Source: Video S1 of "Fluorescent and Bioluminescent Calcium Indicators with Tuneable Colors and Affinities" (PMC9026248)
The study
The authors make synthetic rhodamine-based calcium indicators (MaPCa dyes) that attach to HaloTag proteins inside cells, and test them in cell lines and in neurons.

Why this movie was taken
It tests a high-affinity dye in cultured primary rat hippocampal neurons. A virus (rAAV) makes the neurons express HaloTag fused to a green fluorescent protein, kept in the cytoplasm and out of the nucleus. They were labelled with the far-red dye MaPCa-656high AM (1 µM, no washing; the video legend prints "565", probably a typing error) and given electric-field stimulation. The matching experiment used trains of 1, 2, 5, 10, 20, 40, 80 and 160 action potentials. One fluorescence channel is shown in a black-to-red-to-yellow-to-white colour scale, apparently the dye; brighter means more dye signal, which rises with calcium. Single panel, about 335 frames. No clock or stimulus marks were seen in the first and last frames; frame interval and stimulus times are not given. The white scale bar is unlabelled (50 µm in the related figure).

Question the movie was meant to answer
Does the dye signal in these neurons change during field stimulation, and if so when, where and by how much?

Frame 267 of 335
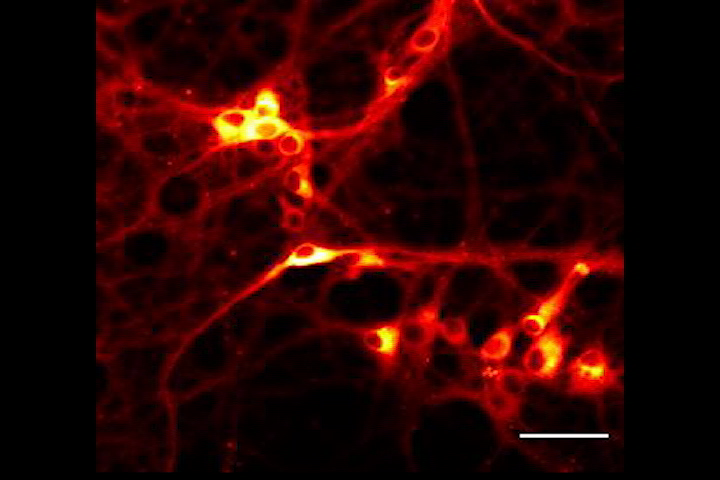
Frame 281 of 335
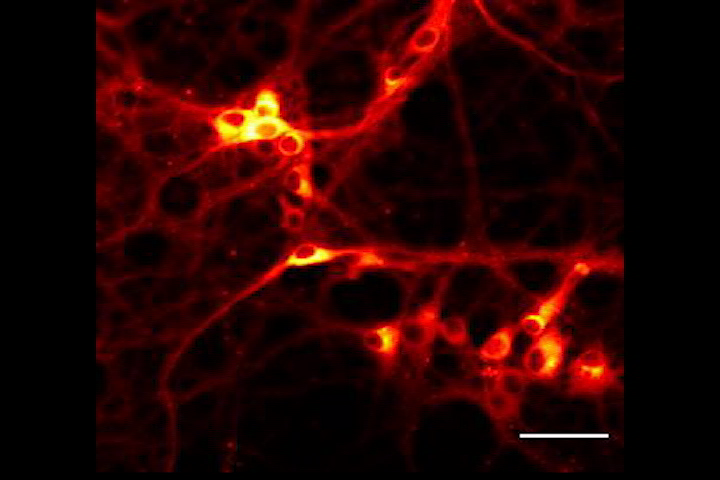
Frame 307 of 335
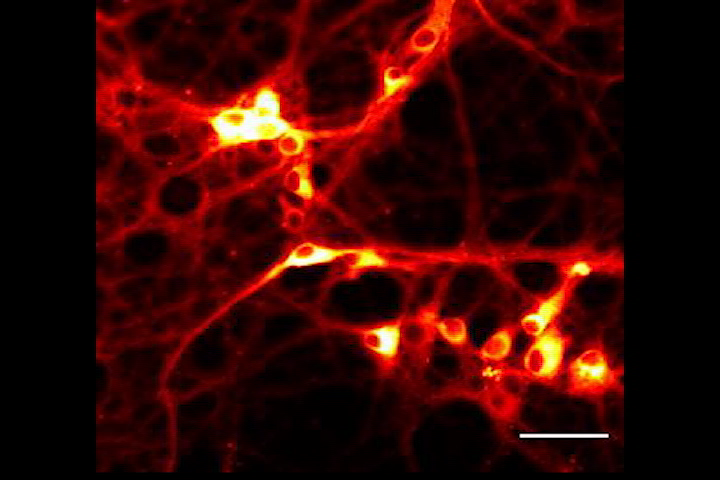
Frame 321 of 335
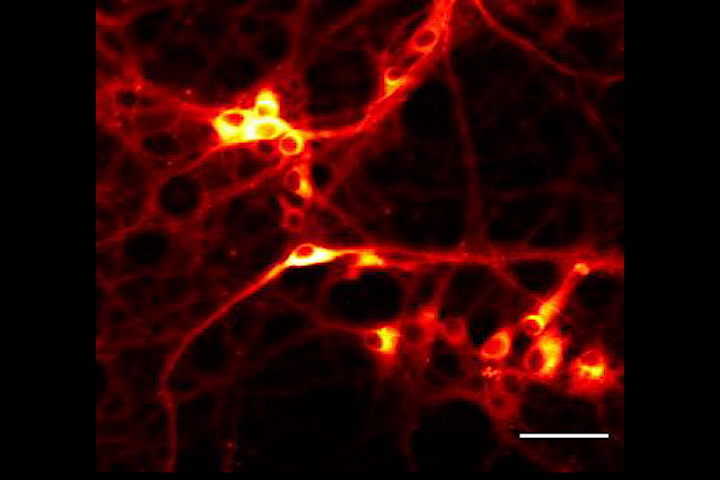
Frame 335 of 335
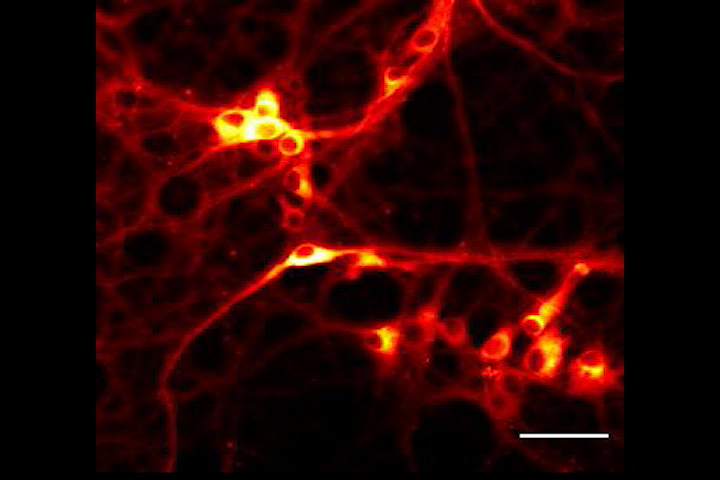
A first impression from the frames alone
One process switches to a persistently higher MaPCa level after the seventh volley and stays there. Seen: the process is faint at frame 258, clearly brighter at 267, and still bright at 296 and 335, while most neighbouring neurites return close to rest. The notes put it at about one and a half times its earlier level, with no further step after the eighth volley. Inference: a rise that stays level looks more like a changed state than slow clearance. Candidates are persistent axonal firing, failed extrusion, local injury from the field, or calcium entry from outside. Known work describes persistent axonal firing after prolonged stimulation in some interneurons, but this movie does not identify the cell. A small focus shift or process movement is the main alternative.

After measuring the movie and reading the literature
One branched nerve fibre stays lit after stimulation
In one culture, one thin branching nerve fibre settled at nearly twice its earlier calcium-dye brightness after the seventh electrical train and was still there about 45 seconds later, when the movie ended, while most neighbouring fibres fell back close to rest; the cause is untested.

What is missing comes first. No test of cause was possible: there is no TTX, voltage, green reference channel, soma or longer recovery in this movie, and the paper's only other movie is a different experiment. Everything below concerns one arbor in one culture.

The first reader saw one process brighten after the seventh volley and stay bright. That is correct and larger than stated. The process rests at 62-65 display units through six volleys, then at 119 after the seventh and 116 after the eighth; with local background removed the change is 2.3-fold. Both daughters beyond a branch point step with it. Of 7,353 small boxes covering the labelled field, 132 rise more than 1.5-fold, and 108 of these form one connected set, this arbor. Two weaker strands also step, while other traced neurites rise 7-17%.

Is it calcium? Images stay registered within 0.06 px. Sharpness near the process drops 3%, so a tiny local focus change cannot be dismissed on that measure. The eighth volley gives a better test. A process that had come into focus or gained dye should have peaked at 380; an object laid over it would give 259. It peaked at 196, and all 132 stepped boxes fall below both predictions. The resting level moved and the stimulated ceiling did not, as expected of a sustained calcium rise.

Why does it stay up? The transient decays within seconds to a plateau that twice as many spikes do not raise: 1 of 132 boxes gained over 10%. That suits a switched state, such as a cell that keeps firing. Fast glutamate reverberation is unlikely because NBQX and APV were present. But several measurements cut the other way. The plateau drifts down, at rates that would erase it in 1.5 to 6.5 minutes, so a very slow clearance tail fits as well. Step sizes across the field form a continuous tail rather than two groups. Flicker is hardly shared between segments. Only 158 spikes had been evoked, against about 370 needed by hippocampal neurogliaform cells in slices. Another cell ramps steadily upward, so damage is a real concern. I put persistent firing at about 40% and slow non-spiking calcium at about 30%.

The paper neither describes nor plots this event. Its main trace is a baseline-corrected average, which would hide it; uncorrected averages show small baseline rises for a sister dye. Persistent firing that outlasts stimulation is already known in interneurons. I judge this a real event with its mechanism open, most likely a new instance of a known kind.

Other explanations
1. Non-spiking slow calcium component: mitochondrial release, pump or exchanger limit, with a minutes-long tail (about 30%). For: late negative slopes; smaller baseline rises across the field after volleys 7-8; continuous spread of step sizes. Against: 160 APs left no more than 80 did (1 of 132 boxes up over 10%).

2. Field or light damage with leak (about 15%). For: the longest trains come last; a cell near (295,140) ramps steadily upward. Against in this arbor: no gradient from one site, profile unchanged, vigorous response to volley 8, no progressive rise.

3. Long depolarisation without spikes (about 10%). For: a bipolar cell near (310,255) shows shoulder-like plateaus lasting about 15-20 s after volley 7 and remaining high after volley 8. Frame rate cannot separate this from firing.

4. Focus, movement, overlap, extra dye, compression (about 5%). For: nearby sharpness fell 3%; jumps of a few units unrelated to volleys occur near frame 86 in some neurites. Against: peak test in 132 of 132 boxes and registration. Caveat: the peak test has no known focus-shift example in this movie to validate it.

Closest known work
Nearest: PMC3952511 (passages opened), barrage firing in neurogliaform and fast-spiking cells. Same: activity outlasting stimulation by tens of seconds. Differs: patch clamp, mouse slices/in vivo, hundreds of APs (370 +/- 71 in CA1), faster firing. Left as new: only a calcium-dye view of a sustained state in one arbor of a dissociated culture, and only if it is firing.

PMC3240177 (opened): conference abstract; persistent firing from distal axons of hippocampal/neocortical interneurons, independent of somatic depolarisation; slices, spikes evoked over minutes; no axonal calcium imaging described.

PMC11069434 (passages opened): ectopic firing in PV cells, 11/12 under AMPA/NMDA block; neocortical slices, seconds.

PMC6194108 (passages opened): astrocyte calcium and barrage firing; imaging of astrocytes, not axons.

PMC12650491 (passages opened): persistent firing of hippocampal neurogliaform cells needs T-type channels; slices.

PMC4339824 (listing only): cortical interneurons with retrograde persistent firing.

Search matched only titles and abstracts; absence of a direct match is weak evidence. A search for mitochondrial calcium plateaus in cultured neurons returned listings I did not open, so that rival was not compared in depth.

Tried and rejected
Focus or drift: registration 0.06 px or less, distant sharpness unchanged; local sharpness down 3%, so rejection rests on the peak test. Bleaching: wrong sign. Display clipping: the process stays below about 205 of 765 units, in the red ramp of the colour map. Ordinary clearance (tau about 1-2 s) does not explain the plateau, but a minutes-long tail is NOT rejected. All-or-none claim: dropped, since step sizes show no second peak. 'Strictly flat' claim: dropped. Shared flicker as a sign of firing: weak, no conclusion. Box statistics failed on an indexing error, redone in checks.

